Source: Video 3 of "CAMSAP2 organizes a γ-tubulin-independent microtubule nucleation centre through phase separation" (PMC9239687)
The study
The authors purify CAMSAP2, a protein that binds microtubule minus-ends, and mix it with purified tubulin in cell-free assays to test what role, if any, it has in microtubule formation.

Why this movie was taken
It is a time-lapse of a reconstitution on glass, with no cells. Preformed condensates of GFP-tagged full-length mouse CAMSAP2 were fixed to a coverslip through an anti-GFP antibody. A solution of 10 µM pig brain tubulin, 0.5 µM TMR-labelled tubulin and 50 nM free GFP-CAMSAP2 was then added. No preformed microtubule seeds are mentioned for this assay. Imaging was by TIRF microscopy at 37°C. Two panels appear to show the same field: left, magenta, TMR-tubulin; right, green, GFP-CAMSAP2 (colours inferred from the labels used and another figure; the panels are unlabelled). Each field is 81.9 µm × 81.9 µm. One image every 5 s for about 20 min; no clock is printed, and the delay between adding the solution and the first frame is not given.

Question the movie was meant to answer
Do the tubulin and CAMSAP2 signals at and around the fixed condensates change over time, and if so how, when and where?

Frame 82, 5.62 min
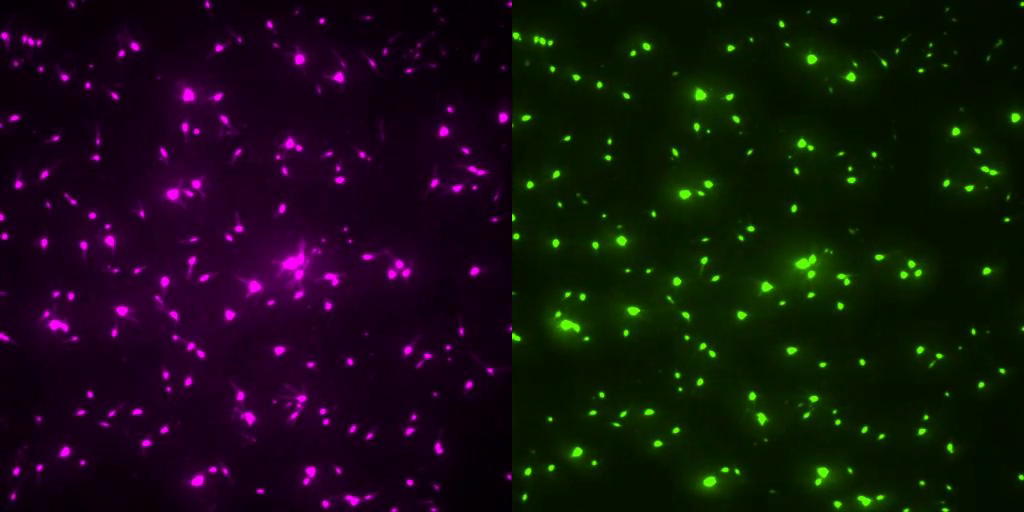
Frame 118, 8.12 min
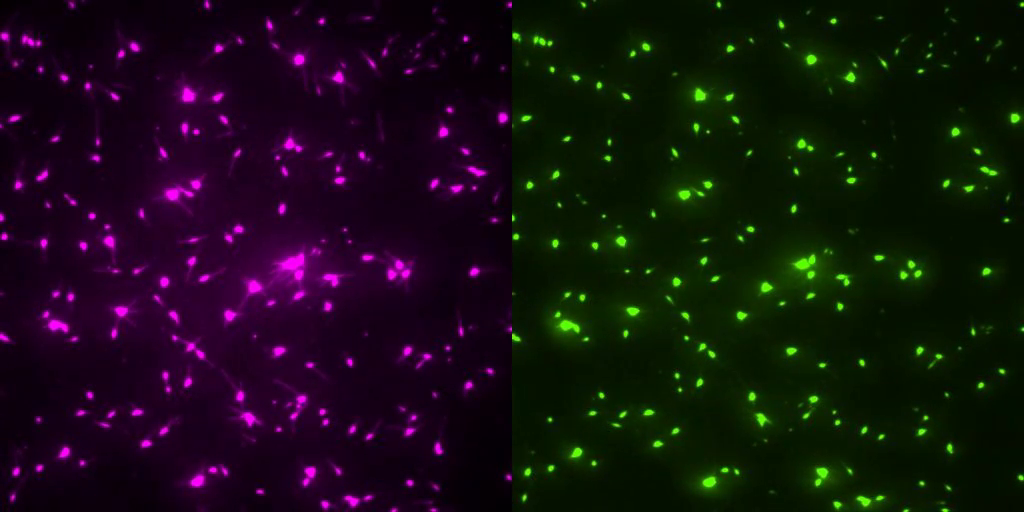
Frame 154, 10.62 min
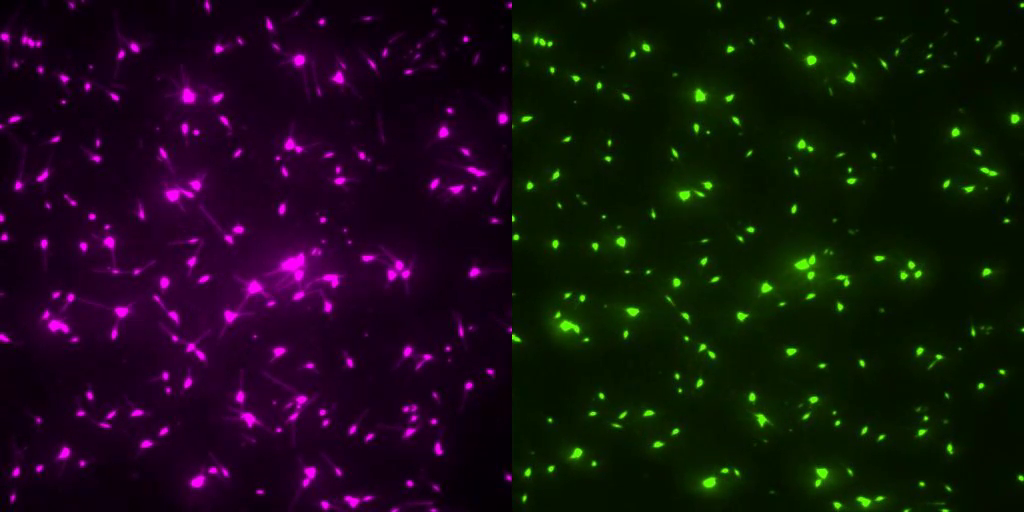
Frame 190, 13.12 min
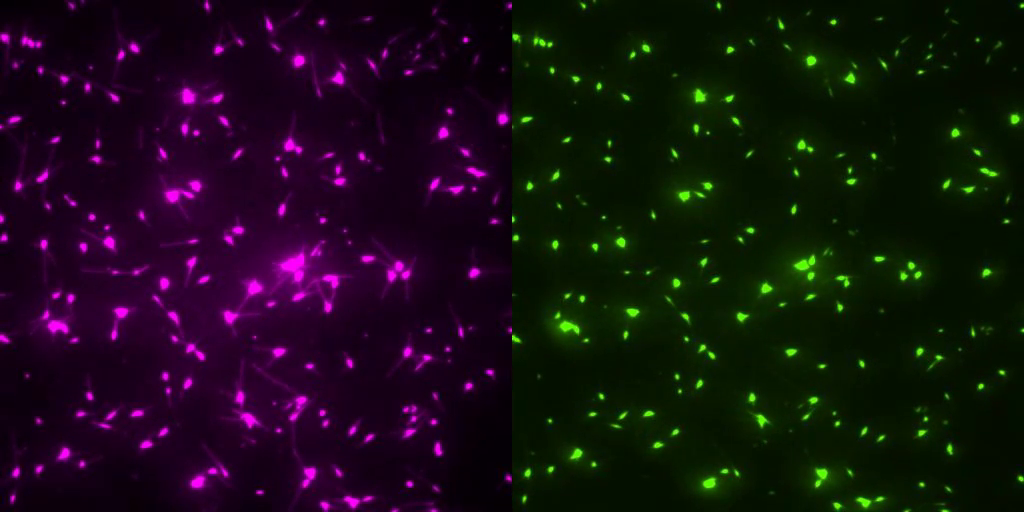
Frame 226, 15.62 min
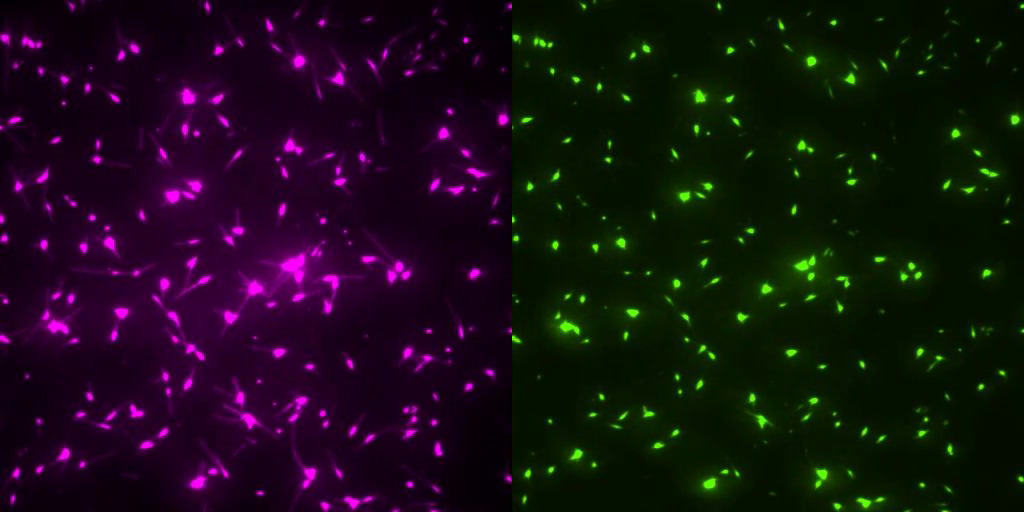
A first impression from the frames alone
Lost microtubules regrow along their old line from a short surviving base, as if the condensate keeps a directional seed. Notes and frames: one filament left of the central cluster is lost near 5.5 min, regrows on the same line, is lost again near 9.6 min, and lengthens again. The upper horizontal filament shrinks to a stub of about 2 µm by 15.9 min, then grows again on the same line. Known: CAMSAP2 can stabilise lattice near minus-ends. Inference: depolymerisation stops at a CAMSAP2-coated inner segment that acts as a reusable seed, so each site needs to nucleate only once per direction. The condensate would then store orientation as well as nucleate. Re-nucleation guided by an elongated CAMSAP2 patch is an alternative.

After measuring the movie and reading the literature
Lost microtubules regrow along their old line
In one movie of microtubules growing from fixed CAMSAP2 droplets, 110 of 181 lost filaments were replaced within about six minutes by growth in the same narrow sector, about four times the rate in never-used sectors; what is kept at the droplet to cause this was not tested.

The cause was not tested: it needs two-colour tubulin exchange and a control without CAMSAP2, and neither is on file. What follows is a counted behaviour in one movie and an inferred mechanism.

Around fixed CAMSAP2 condensates, microtubules grow slowly and are lost quickly. The first reader noted a filament returning along its old line. It does. On line A the filament is lost at 5.5, 9.6 and about 16 min and returns each time; on the upper near-horizontal line it shrinks from 8.3 to 3.4 µm in about 35 s, stops where an earlier loss stopped, and grows out again.

Across the field, 110 of 181 losses on 90 condensates regrew in the same 30° sector (61%), against 14% for never-used directions and 18% for the same angle on other condensates; 71 did not regrow. The preference fades by 45-60° and the field has no common orientation. Only 61 of the 110 pass a strict gradual-ramp test, but these still exceed control, 34% against 8%. Other previously used directions recur at 43%, so the contrast is partly used versus unused sectors, and fixed hidden sites remain a serious rival.

What is kept? Before first use these directions show no tubulin excess. In the gaps tubulin reaches about 0.2 µm further than elsewhere, and CAMSAP2 at the edge has risen while falling slightly in unused directions. This fits a CAMSAP2-associated short microtubule or small bundle that outlasts the collapse. Bleed-through may contribute, but the base keeps about twice the green-to-tubulin ratio that the outer filament loses.

Several measurements went against the stronger claim. Base length and CAMSAP2 excess do not predict regrowth. Shrinkage stops about 0.7 µm beyond the bright CAMSAP2 edge on the two clean lines. The base does not advance with each cycle. Part of the tubulin excess is residue along the whole old line, so some sectors were not fully emptied. 'Directional seed' is an inference, at about even odds.

In Video 4, one of two readable condensates reuses a direction and one does not.

The paper reports growth and shrinkage and arrows examples in Fig. 4I, but in the parts read does not measure reuse. Rescue from a CAMSAP3-stabilised stretch and re-nucleation at one complex are published in PMC10940162. What is left as new is the counted directional persistence of microtubule growth on CAMSAP2 condensates.

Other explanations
1. Fixed nucleation sites or hidden anisotropy present from the start, about 22%. For: other used directions also recur at 43%; never-occupied controls cannot separate memory from poor sites. Against: before first use no tubulin excess, and CAMSAP2 reach if anything slightly lower (-0.05 µm, p=0.07; -0.14 px, p=1e-4 with the looser detector). Sub-resolution sites are not excluded.
2. Parallel bundle, a different member extends next, about 20%. For: the paper's EM shows bundles; gaps are often not fully empty. Against: nothing decisive. A variant of the persistent base without reuse of one polymer.
3. Filament leaves and re-enters the TIRF field, about 7% as main cause. For: 49 of 110 regrowths are not gradual. Against: lines B and C show tip-inward shrinkage over about 35-40 s and regrowth on line C is a base-outward ramp; the gradual subset gives 34% against 8%.
4. Field-wide bias, about 1%: nematic order 0.05; same angle on other condensates 18%.
5. Bleed-through explaining base CAMSAP2: not excluded as a contribution. Green falls 0.078 per unit tubulin when the outer filament is lost; the retained base carries 0.152.

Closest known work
NEAREST, opened (passages): PMC10940162, purified CAMSAPs and γ-tubulin ring complexes. Reports 're-nucleation efficiency' after depolymerisation at the same complex and 'rescue at the microtubule plus end from CAMSAP3-stabilized stretch'. Same: shrinkage to a CAMSAP-held segment or nucleator, then regrowth. Differs: single microtubules, no condensates, no directional statistics in what I read. Left as new: the counted same-sector regrowth on CAMSAP2 condensates (110/181 against 14%).
PMC9998277 (opened, passages): CAMSAP3 minus-end stabilisation; summarises that CAMSAP2 stays on and stabilises minus-end lattice. No asters.
PMC10367440 (opened, passages): MAP65/PRC1 condensates nucleate bundle asters with a slowly hydrolysable GTP analog, so no loss and regrowth.
PMC3260198 (abstract only): rescues at stabilised lattice islands; no CAMSAP.
PMC4000804 (Hendershott & Vale): not in the open collection. Jiang et al. 2014: not read.

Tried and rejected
First collapse detector too lax: 78% regrowth with a 20 s median lag, largely threshold flicker; replaced by whole-sector 40 s hold. Regrowth against base length or CAMSAP2 excess: no relation. Outward advance of the base per cycle, suggested by line A: not significant, 64 pairs, p=0.23. Global orientation bias: none. Matching Video 4 to a crop of Video 3: no convincing match. Tip tracking failed on lines E and K (not used). Several hand-drawn lines in a check missed their filament (not used). A far-from-base calculation returned nan, redone in a check.

